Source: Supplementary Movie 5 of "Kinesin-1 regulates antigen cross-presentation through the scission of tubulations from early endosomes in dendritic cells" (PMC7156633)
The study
The authors use dendritic cells from normal mice and from mice lacking Kif5b, the heavy chain of the microtubule motor kinesin-1, in their blood cell lineages. They ask how the motor and the cytoskeleton affect the handling of internalised material and antigen presentation.

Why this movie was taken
It is the actin part of a cytoskeleton drug series, alongside DMSO (control) and nocodazole (microtubule depolymerisation) movies. Living wild-type mouse bone marrow-derived dendritic cells were pre-treated with latrunculin B (LatB, 1 µM), which depolymerises actin filaments. They were given wheat germ agglutinin Alexa Fluor 488 (WGA-488, green) for 5 min and chased for 5 min; the paper uses this to label early endosomes. Single panel, spinning disk microscopy, 63x objective, 50 ms exposure, 37 °C. The printed clock runs from 00:00 to 05:00 min. The frame interval is not stated, and no scale bar is visible in the frames supplied.

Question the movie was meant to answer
How do WGA-labelled endosomes look and behave over 5 min in cells pre-treated with an actin-depolymerising drug?

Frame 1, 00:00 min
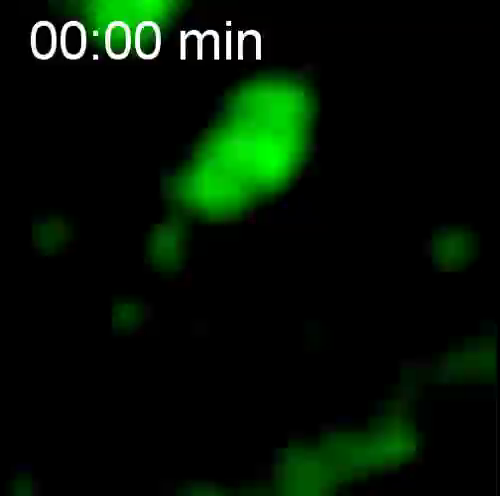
A dendritic cell samples its surroundings by endocytosis and sorts the catch in early endosomes, sending some cargo back to the surface and some on toward degradation and antigen presentation. WGA binds sialic acid and N-acetylglucosamine on surface glycoproteins and enters with them, so after a 5 min pulse and 5 min chase it should mark mainly early endosomes, plus any lectin still on the plasma membrane. In other cells, motors on microtubules pull endosomal membrane into tubules, while branched actin, nucleated by Arp2/3 under WASH, organises sorting domains and helps tubules pinch off. LatB sequesters actin monomers, so filaments that turn over are lost; microtubules should remain, and the test is what endosomes can still do with them.

At the start, WGA fills a large, elongated, lobed compartment, with several small, dimmer vesicles scattered around it. The lobes could be domains of one endosome or several endosomes pressed together, which this resolution cannot separate. A small body lies just off its narrower end, joined by faint signal: possibly a bud on a neck, possibly a separate neighbour. A dimmer, ribbon-like structure farther away may be tubular endosome or labelled cell surface. One still frame cannot show whether LatB caused any of these shapes.

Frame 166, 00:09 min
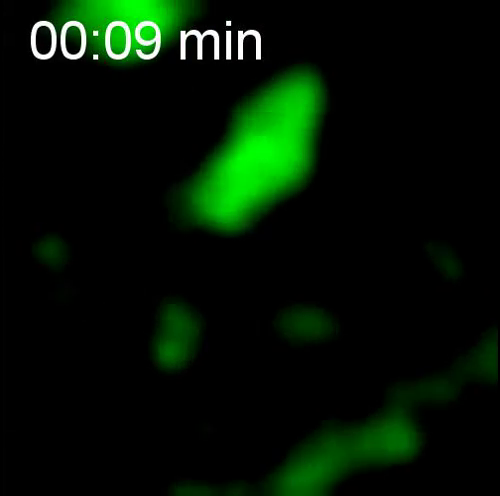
The endosomes keep moving and changing shape despite LatB, and the small body beside the large compartment comes away only after losing and regaining its connection. It stretches away within about a second on a faint strand, which fades by 3 s. At 3.7 s the endosome sends out a tapered process that reaches the body again, and only from about 4.5 s are the two clearly apart. The stretching and rejoining favour a real bud or tubule, and the last separation is a possible fission; the strand's earlier return shows that losing sight of it is not proof of scission. If it was fission, microtubule motors probably supplied the pull, with dynamin or tension severing the neck; residual filaments cannot be excluded. The body drifts off, nearly vanishes, regains most of its signal at 7 s and fades again, so its dimming reflects depth.

The large compartment remains intact but becomes more tapered, with a dim shoulder at its narrow end that could be a new bud or an overlapping vesicle. Below it, one vesicle elongates at 1 s, gains about fourfold in signal by 4 s, then points short tails toward the endosome at 5 and 7 s; another becomes visible nearby. A gain this fast more likely reflects shifting depth than new cargo. The ribbon-like structure stays in place, apart from a short spur that is gone by about 5 s.

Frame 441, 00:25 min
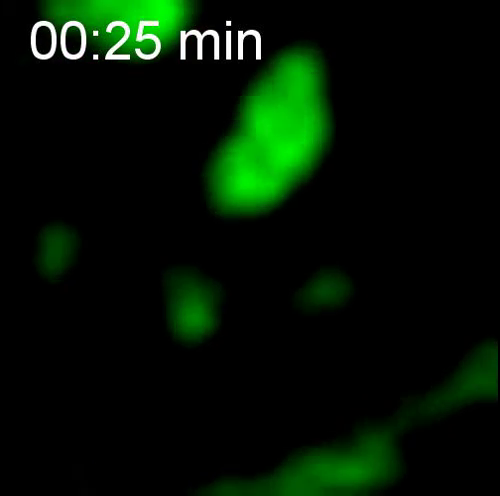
The large endosome extends a short process and then loses it without visibly releasing a carrier. The dim shoulder at its narrow end becomes a pointed projection, reaches farthest at about 15 s, shrinks to a nub by 20 s, and is gone by 25 s, leaving a rounded end. This favours a bud or tubule over an overlapping vesicle. Motors probably pulled it out, and membrane tension drew it back when they let go; impaired scission under LatB could contribute, but tubules also retract in untreated cells, and part of it may have left the focal plane.

The compartment shortens, and by 23–25 s a dimmer cleft separates two WGA-rich lobes, consistent with domains or pressed-together endosomes; it has not divided. Below it, a vesicle briefly grows a tail toward it at 23 s, which has shortened by 25 s. The small vesicles mostly jiggle locally, without sustained directed runs. The ribbon keeps its thin bridge while bending, as flexible membrane would.

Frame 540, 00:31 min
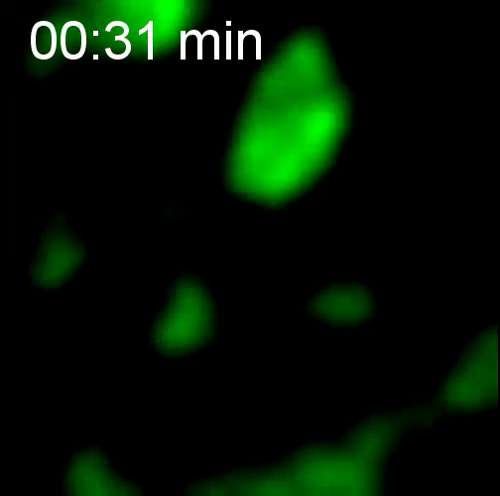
The large endosome remodels without dividing. Its two-lobed look is strongest at 27 s, when a waist bends the compartment, but by 29 s the waist has filled in and WGA is concentrated along one flank and the broad base, leaving the narrower end dimmer. The cleft was therefore not a step toward fission. Shifting domains in one membrane, or pressed-together endosomes turning over one another, could both produce this. A short point grows from a corner of the base at 29–30 s and is gone at 31 s, another brief protrusion with no visible carrier released.

The vesicle below narrows at its middle at 27 s and again near 30 s, then becomes compact, so it too fails to split, or two touching vesicles stay together. Its neighbour stretches and recoils around 29 s. Motors probably still tug on these membranes under LatB, though tumbling in depth could contribute.

The ribbon's bridge thins until barely visible, through stretching or loss of focus; a break is not established. Another WGA-positive body enters at the field's edge.

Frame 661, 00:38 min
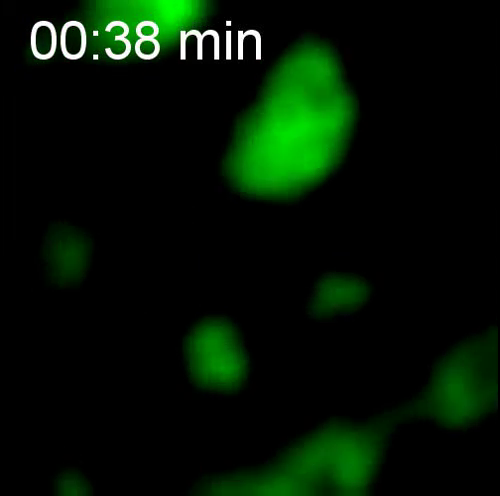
The vesicle below the large endosome now makes a net displacement instead of only jiggling. It hardly moves until 33 s, then drifts away from the endosome toward the ribbon, covering more than half its own length by 38 s. It alternates between rounded and elongated outlines without splitting. Slow, uneven travel in one direction fits intermittent motor pulling on microtubules that LatB leaves in place, but loosely tethered drift after actin loss could look similar. Its neighbour stretches at 33 s, fades at 36 s and recovers by 38 s, more like tilting through the focal plane than losing cargo.

The large endosome stays whole while WGA redistributes within it. A dim pocket appears near the narrow end at 32–33 s, a richer band crosses the middle at 35 s, and the pocket shows again at 38 s. It could be lumen enclosed by lectin-labelled membrane, or a gap between pressed-together endosomes.

The ribbon's bridge nearly vanishes around 35 s but is clear again by 37–38 s, favouring a flexible, continuous connection over a break.

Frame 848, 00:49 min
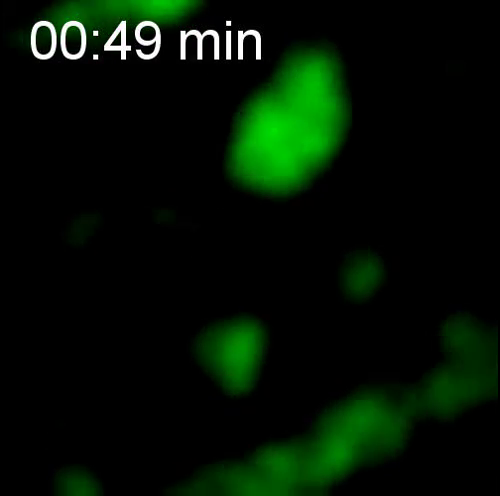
The vesicle below the large endosome reverses instead of continuing its run, which weakens my earlier reading of net transport. By 40 s it is back toward the endosome by about a third of its length. It sidesteps and recovers by 44 s, stays nearly still and round until 48 s, then turns triangular and shifts toward the ribbon at 49 s. Opposing motors pulling at several points could do this, as could jostling of a loosely tethered vesicle. Its neighbour bends into a comma at 42 s, then creeps about half its length away by 46 s and pauses.

The large endosome again stays whole, and its two WGA-rich lobes with a notched flank return at 49 s. Their recurrence suggests lasting domains or two endosomes held together, rather than progress toward fission.

The ribbon lengthens toward its partner, leaving a shorter, broader link by 49 s, though fusion is not established. The dim vesicle at the side shrinks and fades, probably by leaving focus; bleaching alone would not single it out.

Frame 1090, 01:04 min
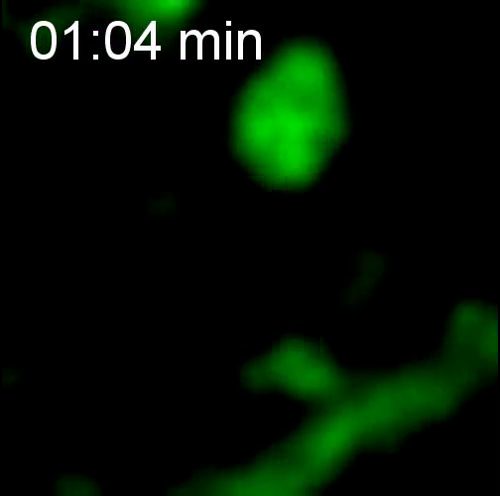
The vesicle below the large endosome stops hovering and reaches the ribbon, the first apparent contact between these two compartments. It wanders by less than its own length until 59 s, changing from triangular to round to oval, then starts toward the ribbon. Between 62 and 64 s it covers over half its length, ending with its leading edge against the ribbon and a narrow tail behind. This abrupt, directed step with a trailing tail suits motor pulling better than loose drift, though one step cannot prove it. The ribbon shows a WGA-rich bump facing the vesicle at 62 s, so both membranes may have reached out. Tethering, perhaps before SNARE-driven fusion, is possible, but so is overlap in depth; WGA transfer is not evident.

The ribbon's link to its partner fills in from 54 s, supporting one flexible, continuous structure. The large endosome reshuffles its WGA-rich domains again without dividing, while the vesicle's neighbour thins and fades, probably tilting out of focus.

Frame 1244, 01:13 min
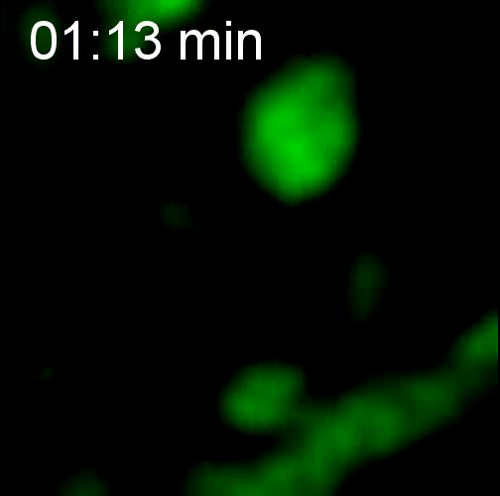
The vesicle stays docked beside the ribbon without visibly merging, which strengthens tethering over chance overlap in depth. It draws out a tapered neck to the ribbon at 65 s, and the neck is thinnest and dimmest near 67 s but does not disappear. From 68 s the vesicle is broadly joined again and remains so as it rounds up at 70 s, lengthens at 71 s and becomes compact by 73 s, having shifted along the ribbon. The join meets a WGA-rich patch at about the same place on the ribbon for much of this time, suggesting a lasting contact site, perhaps a tether or narrow membrane bridge pulled by motors and recoiling under tension. The vesicle keeps most of its WGA, so full fusion has not occurred; transient "kiss-and-run" exchange cannot be excluded.

Its neighbour looks like two beads at 67 s but one body by 68 s, so fission is not established. The large endosome stays whole; its late shift is partly shared by other structures, probably reflecting cell or stage drift.

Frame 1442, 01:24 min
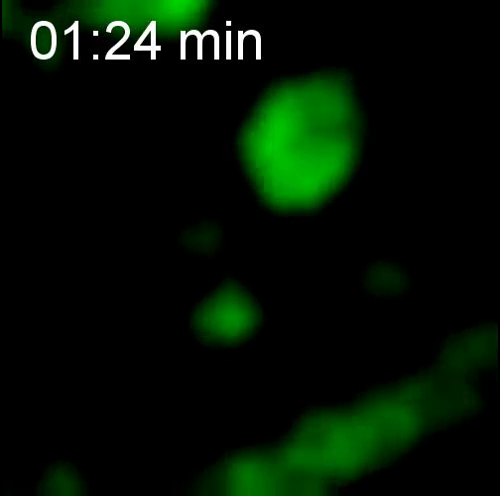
The vesicle ends roughly 20 s of contact and leaves the ribbon, so the docking was reversible and did not lead to full fusion. It draws a broad neck toward the ribbon at 75 s and presses against it at 76 s. By 79 s it is a crescent on a thin tail, and a narrower, dimmer join persists through 83 s. At about 84 s the join is barely detectable and then gone, leaving a small spur on the ribbon that faced the vesicle. Within about two seconds of the break the vesicle has moved more than its own length back toward the large endosome, with a pointed end leading. A sudden release after stretching suggests that motors overcame a tether or severed a narrow bridge, and the spur favours a membrane or tether under tension. The pointed front favours motor pulling over recoil alone. The vesicle still carries substantial WGA, though brief exchange remains possible.

The large endosome rounds up without dividing, and a WGA-rich crescent encloses a dim pocket from about 81 s. This leans toward labelled membrane around a lumen, although pressed-together endosomes could still produce it.

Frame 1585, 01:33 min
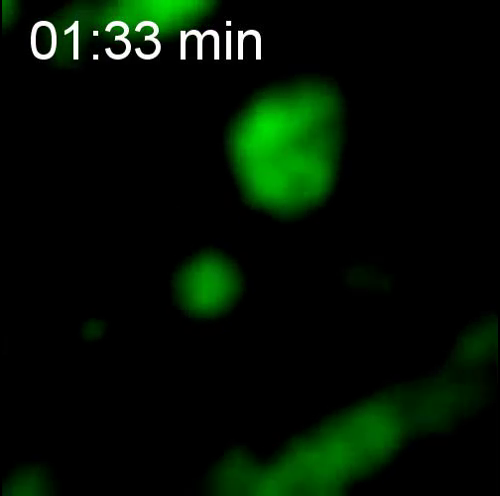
The vesicle released from the ribbon does not keep travelling; it resumes a back-and-forth motion that fits an unsettled tug-of-war on microtubules. It moves away from the ribbon by 86 s, eases back until 30 s past the minute, then jumps more than half its diameter at 91 s, drawing out a tapered point ahead of it. By 93 s the point is gone, and the vesicle has rounded up and slipped partly back. Probably a motor pulled locally, then let go, and membrane tension restored the sphere. A tiny WGA-positive body appears nearby at 93 s, but fission from the point was not seen. Likewise, a faint body beside the vesicle at 84 s is gone by 86 s, through fusion or loss of focus.

The large endosome's dim pocket is clearest and roundest at 89 s, with a faint outer rim, then opens and breaks into bands. This could be a shifting lumen, an internal vesicle or pressed-together endosomes. The ribbon's link looks beaded at 91 s but continuous again by 93 s, so it probably did not sever.

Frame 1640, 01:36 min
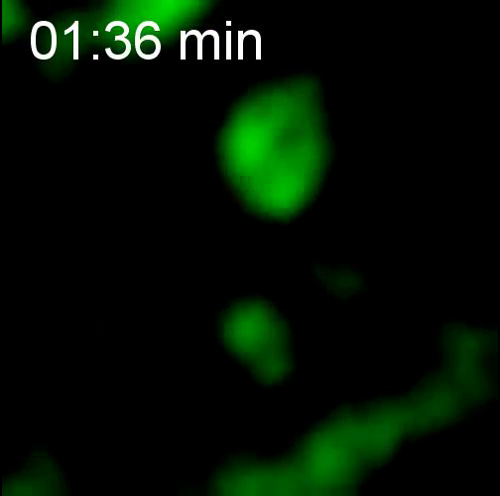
The vesicle reverses again, this time making a run of about its own diameter back toward the ribbon within roughly three seconds, so its release did not end the traffic between these compartments. It creeps at first, briefly forming a corner on its leading side and rounding up near 94 s. It then elongates and moves faster, bending into a bean shape at 95 s. By 96 s a narrower lobe leads and most of the WGA lies in the body behind. Stretching along the path before and during the fastest travel suggests that motors pull on a small membrane patch, with the rest following; drift alone explains this less well. It has not yet reached the ribbon, which is kinking but keeps its link.

The tiny body moves separately and disappears after 94 s, probably out of focus. The large endosome stays whole; its narrow end sharpens from 95 s and its dim pocket returns, suggesting another local pull without a released carrier.

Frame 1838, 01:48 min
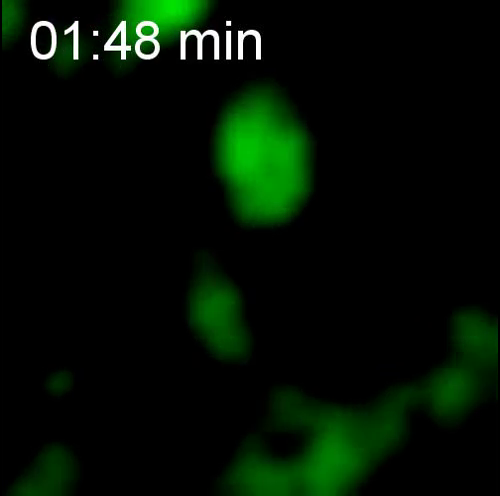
The vesicle sends a thin strand to the ribbon, and a new arm grows from the ribbon where the strand arrived. Its run stalls at 97 s short of contact; it slips back, edges forward again until 101 s, then by 102 s jumps most of its length toward the large endosome, with a faint strand pointing at the endosome by 104 s. From 106 s a narrow extension leaves its other side. At 106.6 s this carries a small WGA-positive tip near the ribbon, and at 107.1 s a dim, continuous thread joins the two. Half a second later the thread is gone and a spur stands on the ribbon at that place. It grows into an arm around a dark gap by 108 s. The simplest reading is a membrane tubule pulled from the vesicle, captured by the ribbon and then broken, leaving its tip behind; a tubule growing from the ribbon to meet the vesicle, or a chance overlap in depth, remains possible. The vesicle is meanwhile drawn out toward both neighbours, as opposing motors on microtubules would do.

The large endosome's point broadens into a dim projection by 102 s and is gone by 104 s with no carrier seen: another pull and recoil, or part tilting out of focus. The ribbon's far end rounds into beads on a thin link.

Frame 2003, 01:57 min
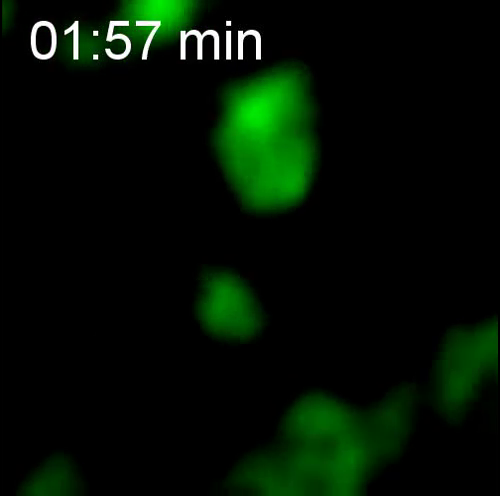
The vesicle resolves its two-way stretch by moving toward the large endosome at 109 s, covering about half its length in the direction its dim tail had pointed. That sequence, tip first and body following, supports motors pulling on a narrow patch. The advance fails: by 111 s the vesicle has slipped most of the way back, and it then barely moves and becomes rounder, consistent with the pull being released or balanced.

The ribbon's arm thickens into a blunt finger at 109 s, then shortens to a rounded lobe against the main body by 117 s. A tubule retracting or folding back under membrane tension would do this, as would a folding cell surface. The link to its partner thins from 116 s and dims sharply near 117 and 118 s, but recovers between these dips and never quite disappears, so it is a narrow, flexible connection rather than a site of scission.

The large endosome's narrow end broadens and gains a concentrated WGA-rich patch from 114 s beside a dimmer shoulder. This could be a clustered domain or an overlapping vesicle; no carrier leaves.

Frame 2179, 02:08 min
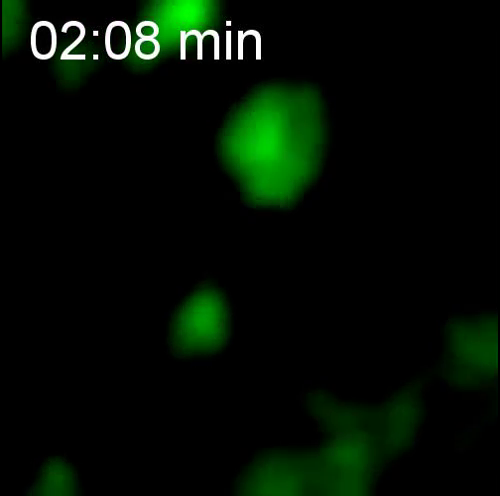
The ribbon's link weakens into a flickering thread. It stays visible but thin until about 124 s, drops below detection for an instant at 125 and again at 127 s, and is faintly back by 128 s. A narrow tubule dipping below detection or out of focus explains this better than scission followed by rejoining. The ribbon's rounded lobe lengthens, then narrows into a dim, slanting arm, leaving a Y-shaped outline. This favours a branching tubular network, with motors perhaps drawing the arm out, though a folded cell surface can look similar.

The large endosome becomes shorter and rounder without dividing. A cleft and side notch separate its lobes at 119 s but fill in by 121 s; a point on one flank peaks at 124 s and recoils by 126 s. Its WGA-rich patch spreads into a central ridge beside a dim flank, through shifting domains or rotation.

The vesicle drifts sideways, interrupted by a brief hop toward the endosome at 124 s that reverses by 126 s. It then tapers toward the endosome without advancing, probably another local pull.

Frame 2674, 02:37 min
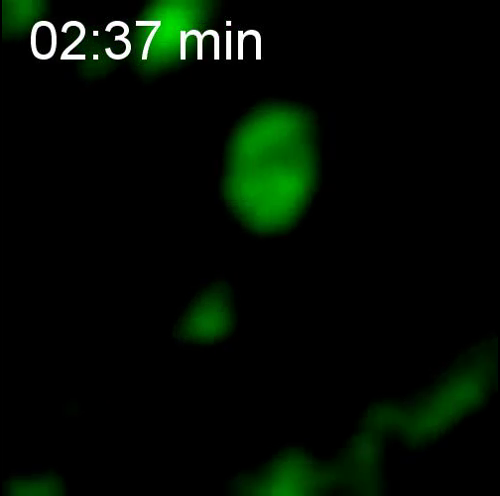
The large endosome settles into a smoother ovoid while the ribbon reorganises into a longer tubule. By 143 s on the clock the endosome has lost its corners, and at 152 s it tilts into an ellipse with a dim interior. At 157 s a dim band separates two WGA-rich ends without any matching notch in the outline. This favours one compartment with a lumen or shifting domains, although rotating, pressed-together endosomes remain possible.

The ribbon's slanting arm is gone by 133 s, and a dim-centred loop appears at 138 s, either a folded tubule or membrane around a small lumen. From 148 s the ribbon and its partner form a nearly continuous band, which narrows and kinks by 157 s. Motors could be extending the membrane along microtubules while its links stay flexible; folding cell surface is still an alternative.

The vesicle flattens toward the ribbon at 138 s, then loses nearly all its signal within two seconds. A speck remains near its place from 141 to 147 s, missing only for an instant, and the vesicle is back by 149 s. Fading and recovery in one spot show a vesicle sinking out of the focal plane and returning, probably the same one, rather than losing its cargo.

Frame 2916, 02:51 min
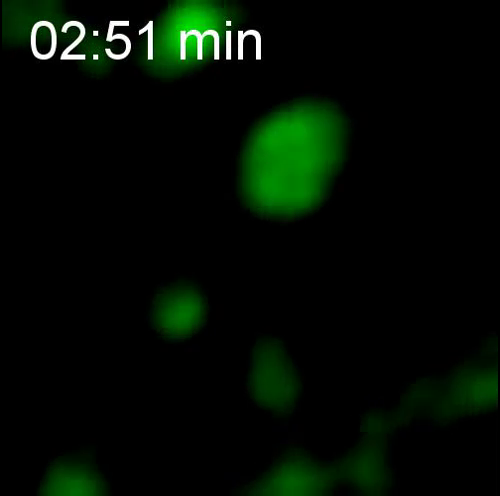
A second WGA-positive body rises between the vesicle and the ribbon, touches the vesicle and lets go within about a second. It is present at 169.1 s without a visible separation from either neighbour, so it more likely came into focus than budded off. At 170.2 s it has swung against the vesicle and the two share one bent outline; by 170.7 s they are apart again and each keeps about the WGA it had before. That is brief contact or overlap in depth, not full fusion. The body then shifts back toward the ribbon. Earlier, the vesicle extends a dim lobe toward the large endosome at 162–167 s, then loses it and rounds up.

The ribbon is drawn out into a thin, beaded tubule, reversing the nearly continuous band of the last interval. Its link fades at 159 s, forms a slender arc by 164 s and is patchy by 171 s, while its outer segment shifts toward the field's edge. Pulling at one end would thin a tubule this way, though defocus could add to it and scission is not established.

The large endosome's smoothness was temporary: small nubs appear at 164 and 169 s, and a flank notch with a dim pocket at 167 s, before it smooths again without dividing.

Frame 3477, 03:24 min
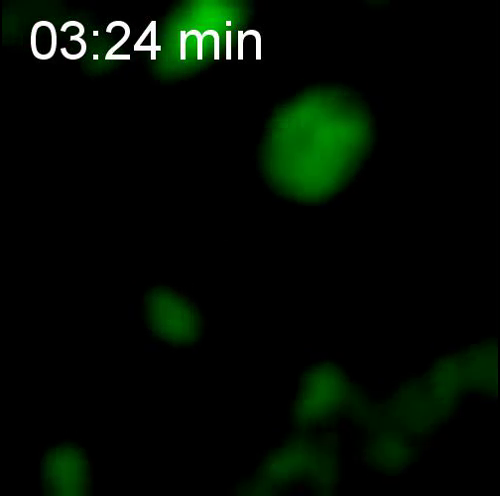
A second WGA-positive vesicle shuttles from near the ribbon to the first vesicle and then back to the ribbon, a second apparent contact between these compartments. The earlier body between them is gone by 173 s while the first vesicle gains no WGA, so it probably left focus instead of fusing. At 190 s a similar one, possibly the same returning from depth, appears nearer the ribbon. It heads for the first vesicle while brightening and reaches it at 192 s, where the two outlines briefly join. By 193 s it has let go, and it then turns back, covering over one and a half diameters in two steps with a pause near 200 s. It meets the ribbon at 203 s, with dim strands to both ribbon segments by 204 s. Runs, a pause and a reversal fit opposing microtubule motors better than loose drift; docking or fusion is unproven.

The ribbon's thin tubule becomes patchy, then thickens into lobes, with a gap that is open for most of 194–202 s and is bridged once the second vesicle arrives. Relaxing tension could do this, as could defocus.

The first vesicle stretches and reorients with little net travel. The large endosome grows a blunt point by 188 s and loses it by 193 s, then rounds around a dim pocket, displaced about a quarter of its width, without visibly releasing a carrier.

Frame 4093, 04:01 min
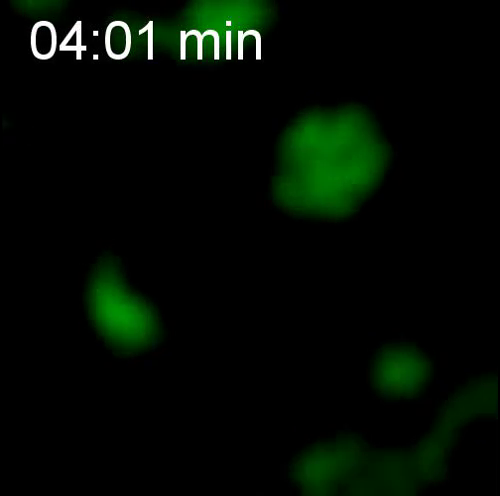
The first vesicle enlarges after a dim body joins it, probably through homotypic fusion. It is small and round at 228 s on the clock while the body approaches on the side away from the large endosome. At 230 s the body's place is taken by a lobe on the vesicle, and by 233 s the lobe has been drawn in, leaving a vesicle with more than twice the area and about three times the WGA. The body alone was too dim to supply all of this, and the vesicle's signal halves at 236 s before recovering, so movement in depth contributes. Two specks beside it at 234–235 s are no longer separate by 236 s.

The second vesicle breaks and remakes its contact with the ribbon. It leaves at 206 s, reaches the nearer segment through a thin neck at 211–214 s, and from 218 s lies in the ribbon's gap so that the two segments join through it. By 231 s a dark space opens beneath it and the ribbon runs around it as one curved band. Its last strand fades at about 240 s, and by 241 s it stands clear, round and still WGA-rich. Repeated contact without full fusion suggests tethering, though small exchanges cannot be excluded.

The large endosome turns scalloped by 241 s without dividing, reviving the possibility of pressed-together endosomes alongside membrane domains.

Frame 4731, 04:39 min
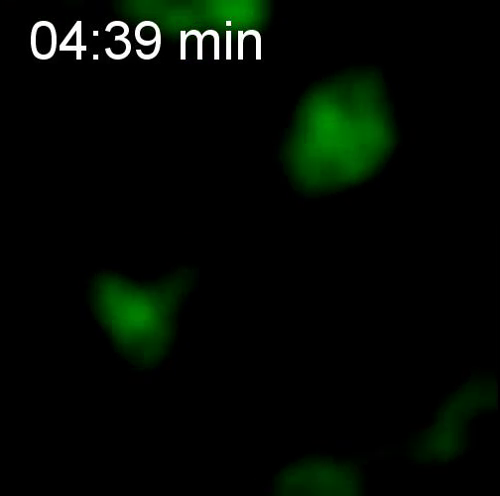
The first vesicle is drawn out at both ends, sending a bead-tipped strand toward the large endosome and a longer tail the opposite way, probably as motors pull on microtubules that LatB spares. It changes outline but travels little until 266 s on the clock. From 267 s a tiny WGA-positive bead stands off its endosome-facing side on a thin strand and stays there for about ten seconds. The strand drops below detection at 270 and 275 s and returns each time, so the bead is probably the swollen tip of a tubule and not a released carrier. From 277 s bead and tail are both drawn back in, leaving a triangular body with a short arm. The bead reached neither the endosome nor freedom, a failed scission or a pull that was let go.

The second vesicle is back against the ribbon by 242 s, stretches across it at 253 s, rounds up beside it at 260 s and fades at about 265 s. The ribbon gains no obvious WGA and becomes patchy, so loss of focus explains this better than fusion. The ribbon's gap opens at about 269 s and is mostly empty afterwards; a strand this dim may simply be below detection.

The large endosome loses its scallops, elongates, and forms a notch at 266 s that fills by 272 s, leaving a pointed corner. It still has not divided.

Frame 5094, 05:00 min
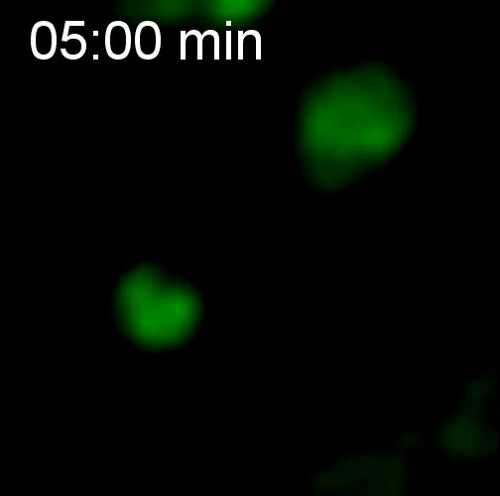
The first vesicle loses its arm and rounds up, so the pull toward the large endosome again ends in recoil rather than delivery. The arm shrinks to a thin strand by 280 s on the clock, a small bead shows once more at 281.5 s, and nothing is left by 282 s, with no carrier seen. The vesicle is bean-shaped, then round by 286–289 s, probably because the motor let go and membrane tension drew the tubule in, though part could have left focus. From about 294 s a notch divides it into two WGA-rich lobes. Two vesicles may therefore be pressed together and not fully merged, although one cup-shaped endosome would look the same.

The large endosome gains a dim shoulder from 286 s but does not divide. The ribbon forks at 285–287 s, and the tip of the fork looks detached for about a second before it is joined again. The ribbon then fades into patches, with a small body in its gap at 300 s. Defocus is likely, as bleaching alone would also dim the vesicle.

Across five minutes, LatB-treated endosomes keep moving, stretching and recoiling. Clear separations are few, and several strands that vanished came back. Comparison with drug-free cells is needed before blaming actin loss for rare scission.

